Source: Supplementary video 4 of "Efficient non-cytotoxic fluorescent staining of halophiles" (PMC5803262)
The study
The authors test MitoTracker dyes, cationic dyes designed to label mitochondria in eukaryotic cells, as stains for living salt-loving microorganisms in their growth medium, and use them to look at cell shape and internal organisation in the archaeon Halobacterium salinarum (strain S9).

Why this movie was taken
Old cultures (15-20 days) contain some unusually long "giant rod" cells. Cells were stained with MitoTracker Orange CMTMRos and kept in the dark for 24 h to reduce motility. In a FLIP (fluorescence loss in photobleaching) test, a full-power 561 nm laser repeatedly bleached a region near one end of a giant rod about 40 µm long, typically for several seconds per cycle about every 30 s. The white square marks the bleached region (typically about 10 x 10 µm). Single confocal fluorescence view; yellow-green is dye signal in pseudocolour. Other cells in the field are outside the square. Scale bar 20 µm; printed clock (min:s) runs from 00:00 to 16:44.

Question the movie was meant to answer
Is the interior of a giant rod continuous or divided into compartments, judged by how fluorescence inside and outside the bleached square behaves over time?

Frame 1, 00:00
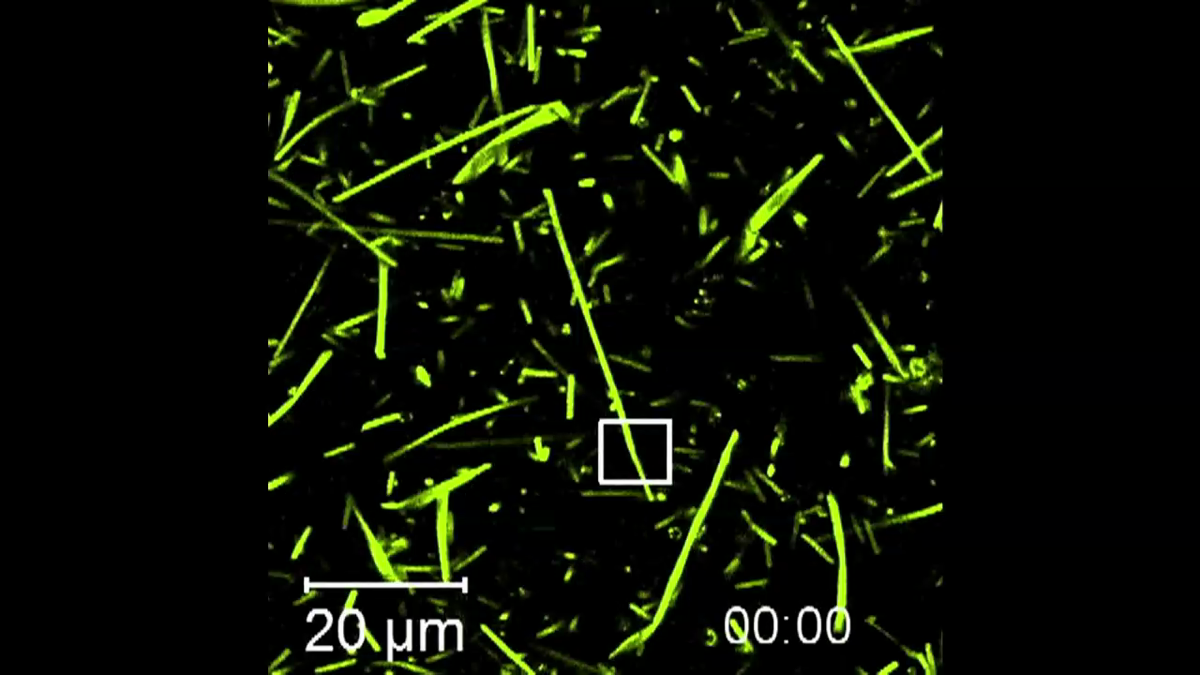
The target is a giant rod of *Halobacterium salinarum*, an archaeon that balances near-saturated salt outside with molar potassium chloride in its cytoplasm, all within one membrane and a protein S-layer. Most neighbours are rods of a few µm, whereas this cell runs about 40 µm, probably because it kept elongating without completing division. MitoTracker Orange is a lipophilic cation, so in energised cells the inside-negative membrane potential should draw it in; its chloromethyl group can then bind protein thiols, leaving a mix of mobile and anchored dye.

The experiment asks whether that interior is shared. Repeated bleaching near one end should drain the whole rod if dye or dye-labelled molecules diffuse freely along it, but should leave distant segments bright if septa seal them off. Unbleached neighbours report fading from imaging alone.

At time zero the rod is stained from end to end, including the stretch inside the square and the short tip beyond it, with no unstained gap or obvious constriction marking a division site. That does not prove continuity: a thin septum could escape resolution, or bright signal could mask it, and adjoining compartments would stain alike. Other long rods are also bright, with dimmer ones probably partly out of focus or less loaded.

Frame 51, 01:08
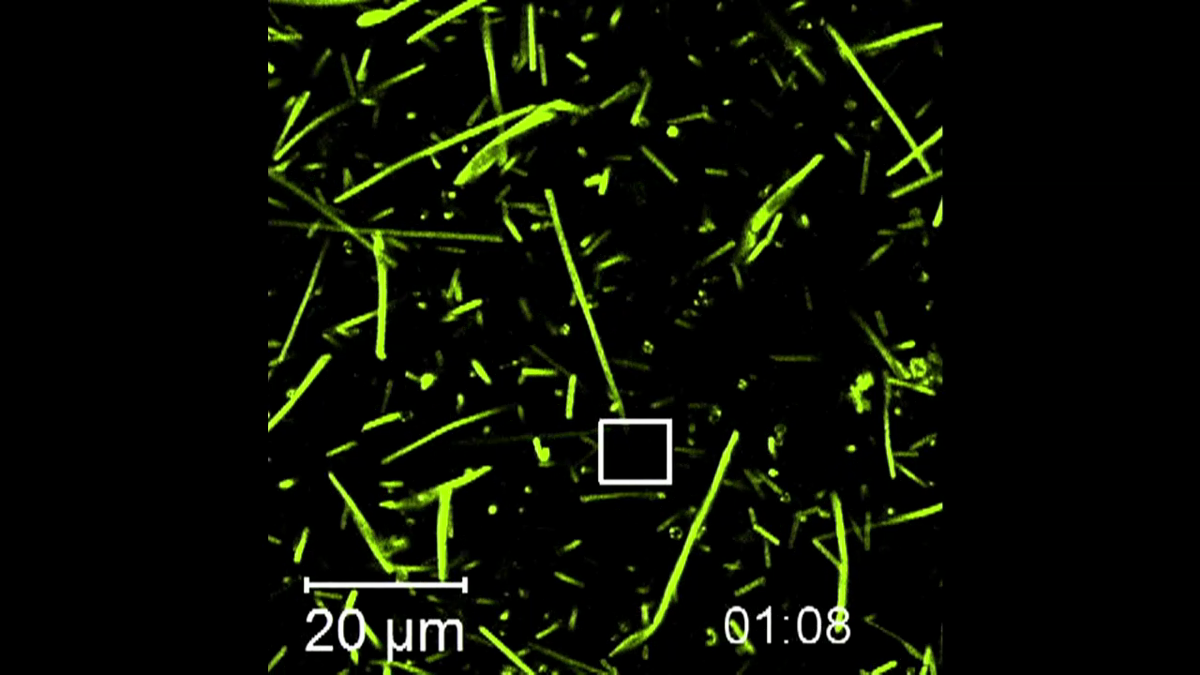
The giant rod's bleached end is exchanging dye with the rest of the cell, the first sign that at least the stretch bordering the square is continuous with it. The rod was intact at 00:18. By 00:38 bleaching had emptied the segment inside the square, leaving a faint tail at the boundary with the long arm. By 00:46 weak signal reached further into the square, and at 01:08 the segment was dark again, probably after another bleach.

Mobile dye or dye-labelled molecules probably diffuse in from the arm and are destroyed in turn. The arm now dims toward the square and looks slightly weaker overall, while long neighbours stay bright, arguing against general fading. A sealed septum at the square's edge should instead give an abrupt step and no refilling. The short tip beyond the square also went dark, through exchange or stray bleaching light. The far arm remains bright, so a barrier further along is still possible, though slow diffusion over tens of µm or display saturation could explain it.

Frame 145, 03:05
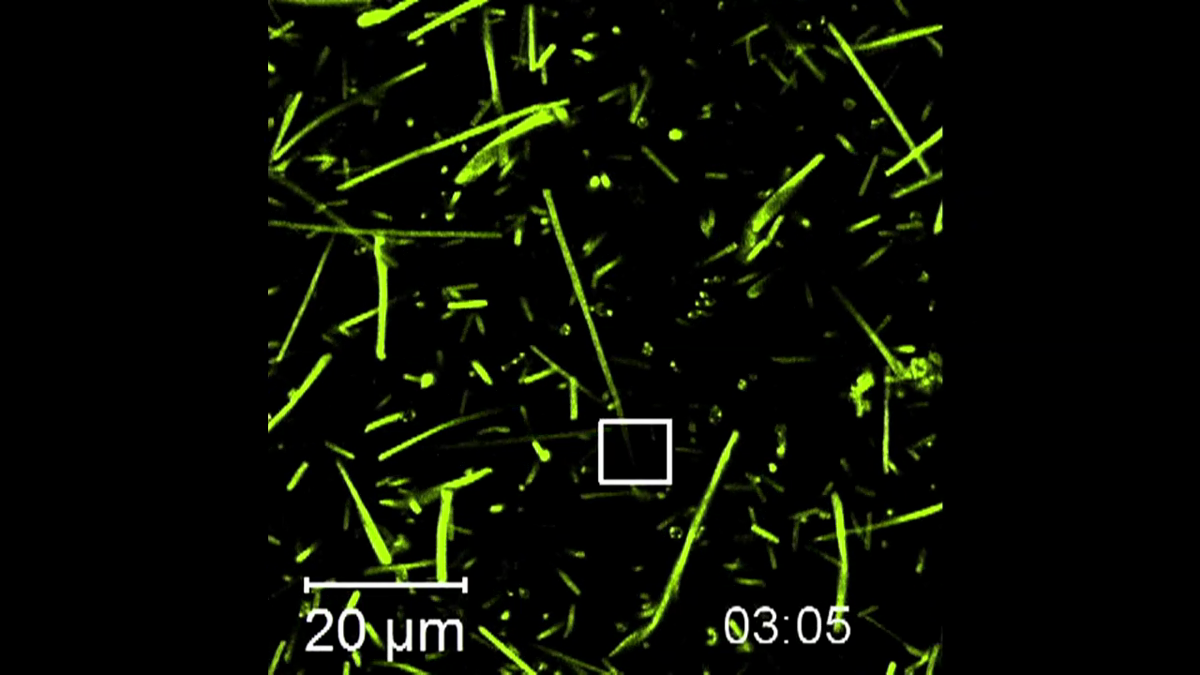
The giant rod keeps losing dye to its bleached end, and the loss now seems to reach along the whole long arm. Between 01:08 and 03:05 the arm dims modestly out to its far pole, still grading down toward the square without an abrupt step. Long stationary neighbours away from the square hold their brightness, so imaging alone is unlikely to explain this. A closed septum partway along should have spared the distal segment, so the barrier left open earlier is now less likely.

Inside the square, a faint streak continuous with the arm shows at 01:19, is nearly gone at 01:45, returns by 01:57, fades by 02:52 and is back at 03:05. This fits repeated refilling and bleaching. The refill stays weak, probably because diffusion along tens of µm is slow and some dye is bound to proteins. A thin rod just beyond the square also dims, through stray bleaching light or a focus shift, so losses right beside the square are weak evidence for exchange.

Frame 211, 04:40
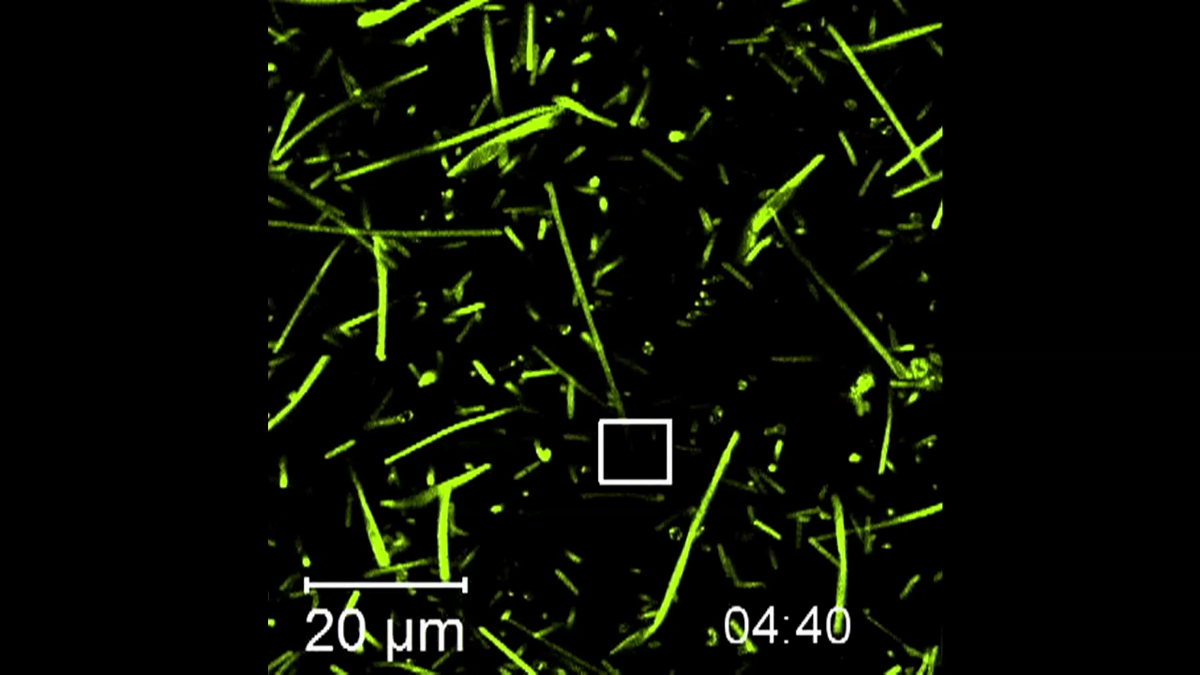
The giant rod's long arm keeps draining slowly into its bleached end, as expected if one shared interior feeds dye to a sink. From 03:05 to 04:40 the arm dims a little further, still out to its far pole, and fades smoothly toward the square with no dark segment or sharp step. Inside the square only a trace appears just past the boundary, less than the streak at 03:05. The arm's mobile pool may be supplying less dye, although the timing within each bleaching cycle could also explain this.

Stationary long neighbours hold their brightness, again arguing against fading from imaging. Other cells still swing through the thin confocal plane: one long rod across the field appears to double in length by 04:40, far too fast for growth. Tilt could therefore mimic dye loss, but the giant rod stays visible along its whole arm, making tilt a less likely explanation. What remains bright is probably slowly exchanging or protein-bound dye.

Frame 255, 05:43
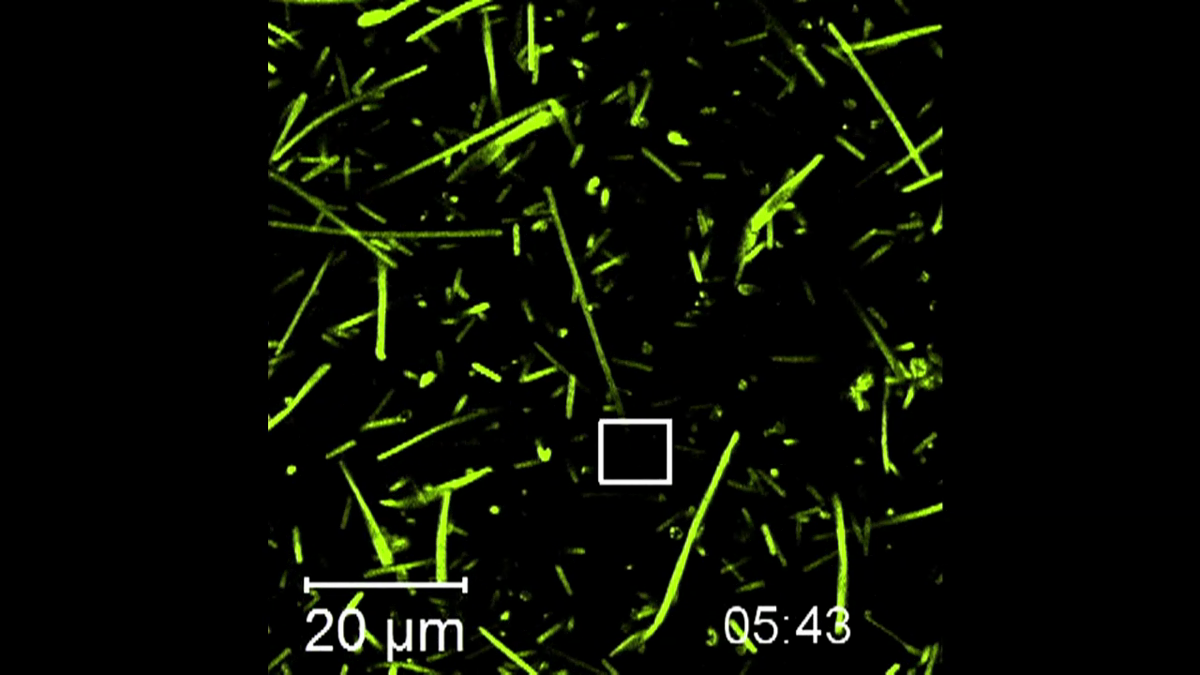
The giant rod goes on feeding dye into its bleached end, and refilling and loss now show as a repeating cycle. A faint streak extends from the arm into the square between 04:40 and 04:51, is gone by 05:11, returns weakly by 05:18-05:24 and is gone again at 05:43. This matches the roughly 30 s bleaching rhythm, so the weak trace at 04:40 partly reflected timing rather than only a depleted supply.

The arm dims slightly along its length, still without a sharp step. Slow loss is expected if the mobile pool is shrinking and the remaining dye is mostly protein-bound. The bright long rod on the far side of the square barely changes. The thin cell just beyond the square, however, nearly disappears, again probably from stray bleaching light.

The long rod across the field loses most of its visible length by 05:11 while its anchored end stays bright, probably because it tilted out of the confocal plane.

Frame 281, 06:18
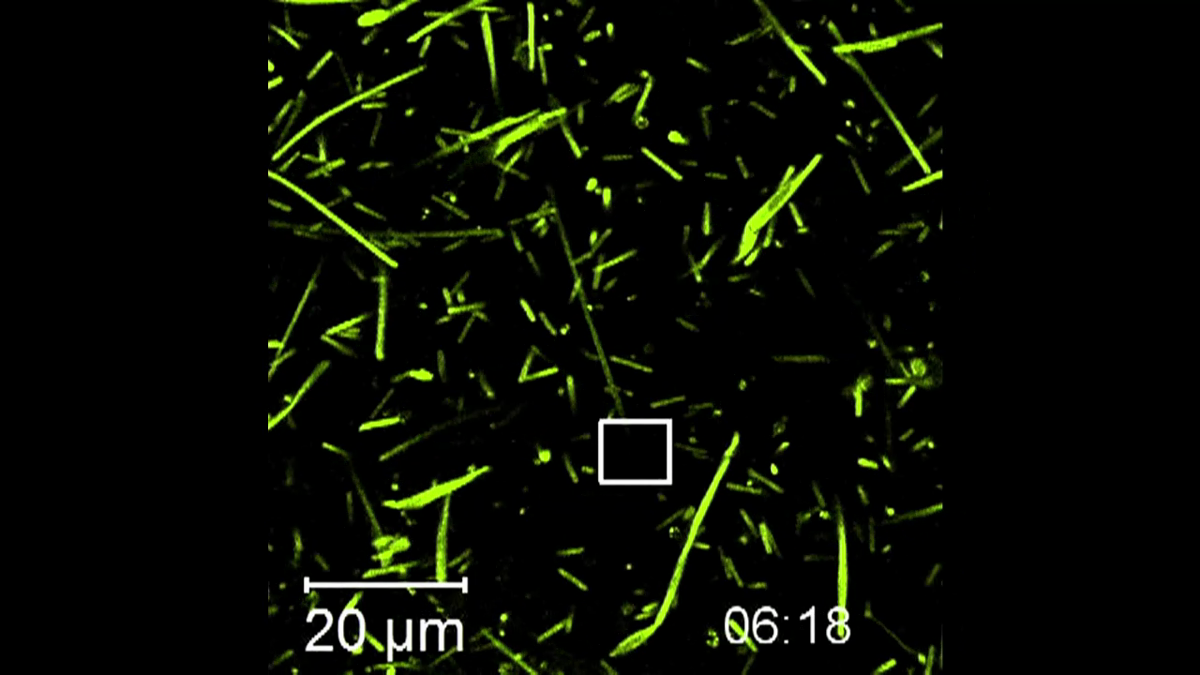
The giant rod is probably still draining slowly through its shared interior, but its sharp drop in brightness at the end of this interval is not dye loss. From 05:43 to 05:57 a barely visible trace of signal enters the square from the arm, and it is gone by 06:15, probably after another bleach. Over the same period the arm dims only slightly, with no step that would suggest a septum.

Between 06:15 and 06:18 the arm fades abruptly, most strongly at the pole farthest from the square, the reverse of the gradient a bleached sink should make. Unbleached long cells change in the same few seconds, some fading and others, including a diagonal rod near the giant rod's far pole, brightening. A shift of focal plane explains this better than diffusion or a collapse of membrane potential. Arm brightness from 06:18 therefore cannot be compared directly with earlier values, and the weakened far pole is not evidence of a compartment.

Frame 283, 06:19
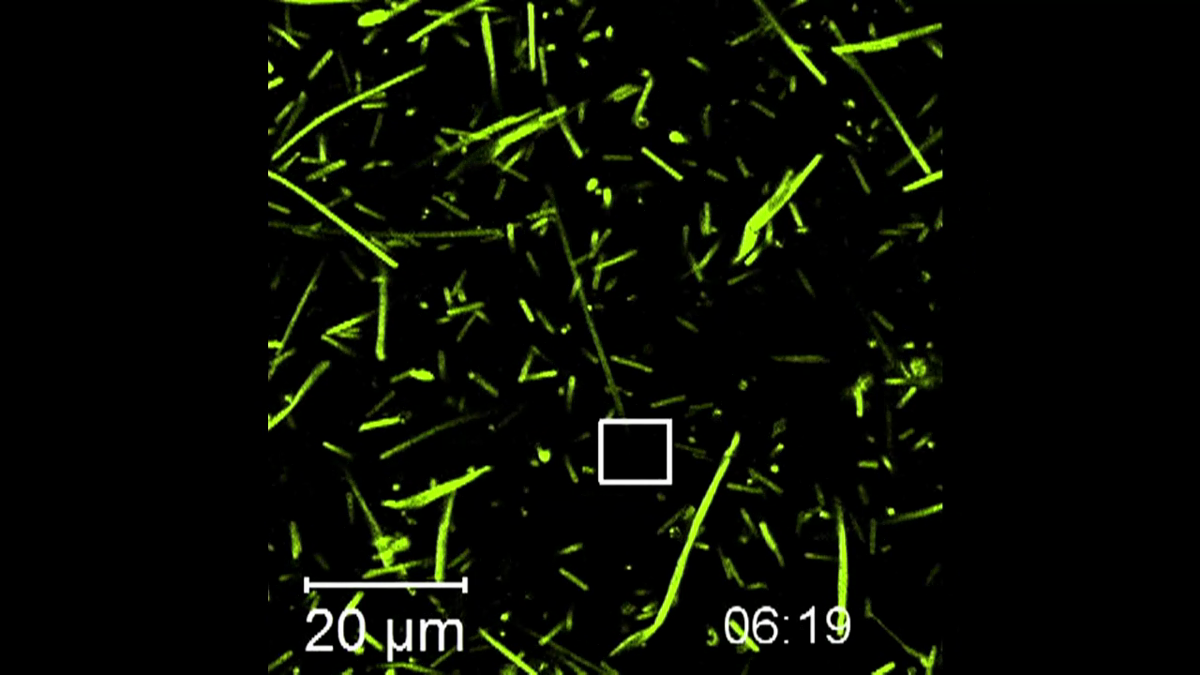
The giant rod's state did not visibly change in this one second. Its arm stays dim and continuous up to the square, palest at the far pole, and the segment inside stays dark. The dimness at 06:18 was therefore not a single-frame flicker. It fits a focal shift, or a slight tilt of the rod, that has held for over a second; whether it will last cannot be told yet, so these frames are no baseline for dye loss. One second is also too short to expect visible refilling, since earlier streaks took several seconds or more to return, so the dark square says nothing new about compartments.

The neighbours show how strongly position in the focal plane affects apparent brightness. A faint, gently curved long rod on the near side of the square brightens along much of its visible length, and several short rods pivot or drift in and out of view. Tilting or bobbing, from residual motility or Brownian motion, probably explains this better than dye uptake within a second.

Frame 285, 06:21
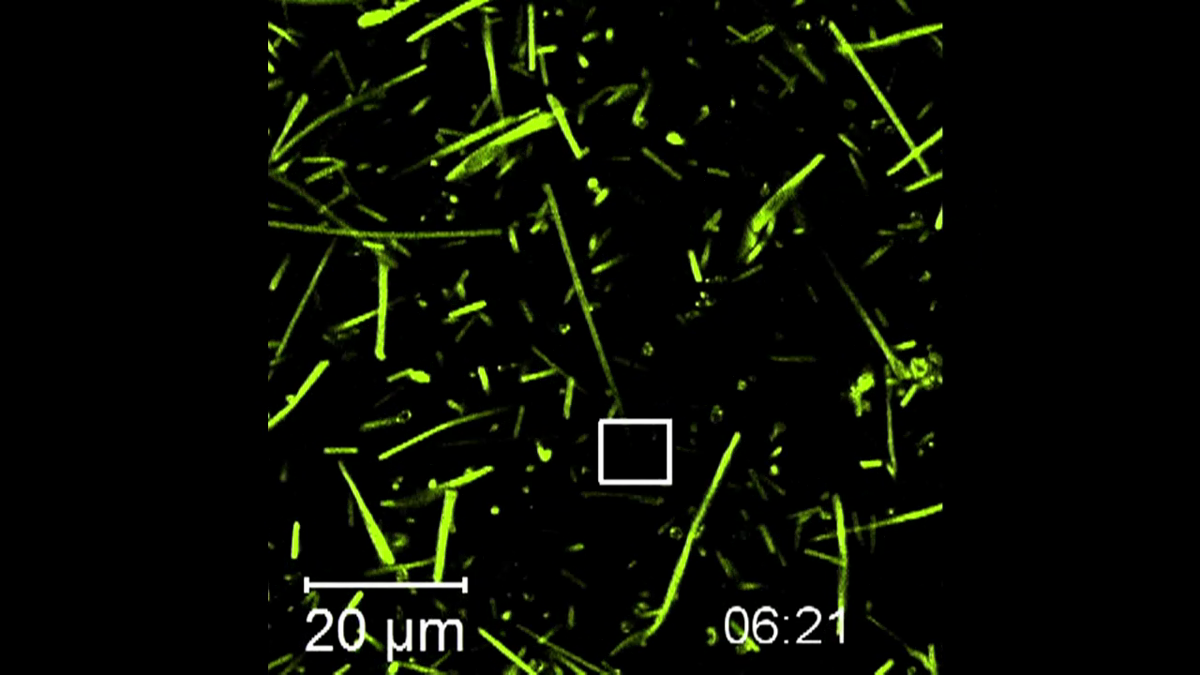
The giant rod has not regained dye; its far pole has come back into the focal plane. Within two seconds the arm brightens, most clearly at the pole farthest from the square, and again fades smoothly toward the bleached end. Dye could not have come from that darker end, and fresh uptake would be unlikely to act so fast. The stretch nearest the square moves the other way and ends slightly dimmer than before the shift, as if the rod rocked along its length, so part of this steep gradient is tilt. The rest still fits a bleached sink fed by one shared interior, with no step suggesting a septum, while the segment inside the square stays dark.

Neighbours support a focal change: a straight diagonal rod well beyond the far pole fades almost completely, while the long horizontal rod it crosses becomes sharper, as expected for cells lying at different depths. Opposite changes in unbleached cells argue against a shared loss of membrane potential.

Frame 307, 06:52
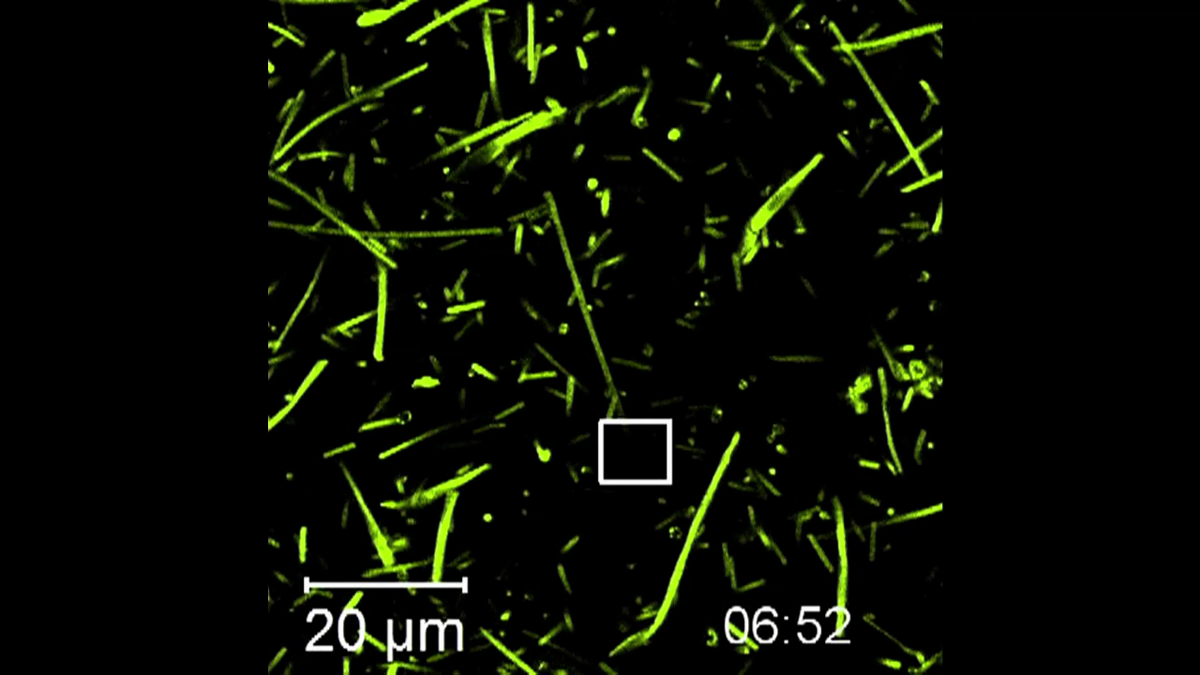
The giant rod completes another weak cycle of refilling and bleaching, with its interior still draining as one connected space. By 06:27-06:30 a faint trace extends from the arm into the square, and it is gone by 06:49, as expected if arriving dye was bleached again. The refill is faint, but so is the stretch of arm that supplies it: the two have kept roughly the same proportion since about 03:40, so the weak streak reports a falling supply more than an exhausted mobile pool.

By 06:52 the arm is slightly dimmer than at 06:21, but it stays continuous out to the far pole, with no dark segment or step suggesting a septum. The loss is modest and could partly reflect focus: at 06:24 the stretch beside the square and the long bright rod on its far side both dim, then recover by 06:27, and the diagonal rod beyond the giant rod's far pole disappears and returns. Such rapid reversals fit movement through the focal plane. The small fork where the arm meets the square is probably a short neighbour overlapping it, so brightness there is poor evidence of refilling.

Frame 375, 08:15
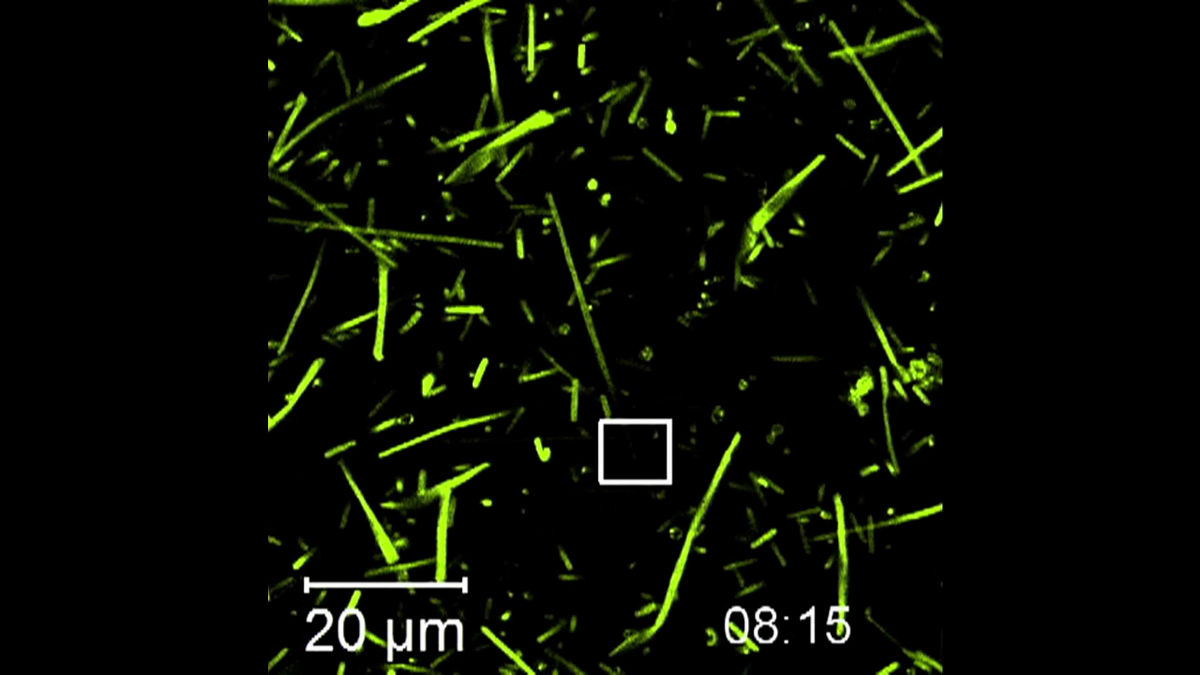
The giant rod continues to lose dye slowly, and most visibly from the part of its arm nearest the bleached end. By 08:15 the last few µm before the square have become very faint, while the far pole stays brighter and the signal grades between them without a step. A shared interior drained from one end explains this. However, small free molecules should even out along such an arm within minutes, so a lasting gradient suggests that much of the dye moves slowly, probably through repeated or lasting binding. Stray bleaching light or a slight tilt could also deepen the loss beside the square.

Refilling continues in each round as a thin streak growing from the arm over some 18 s: it is clear by 07:07, weaker by 07:40 and only a trace at 08:15, when the arm beside the square is also at its faintest. The short rod at the boundary separates from the arm's line, supporting the earlier view that the fork was an overlapping neighbour. Beyond the far pole, the long horizontal rod swings its free end between 07:57 and 08:07, so its dimming is probably tilt.

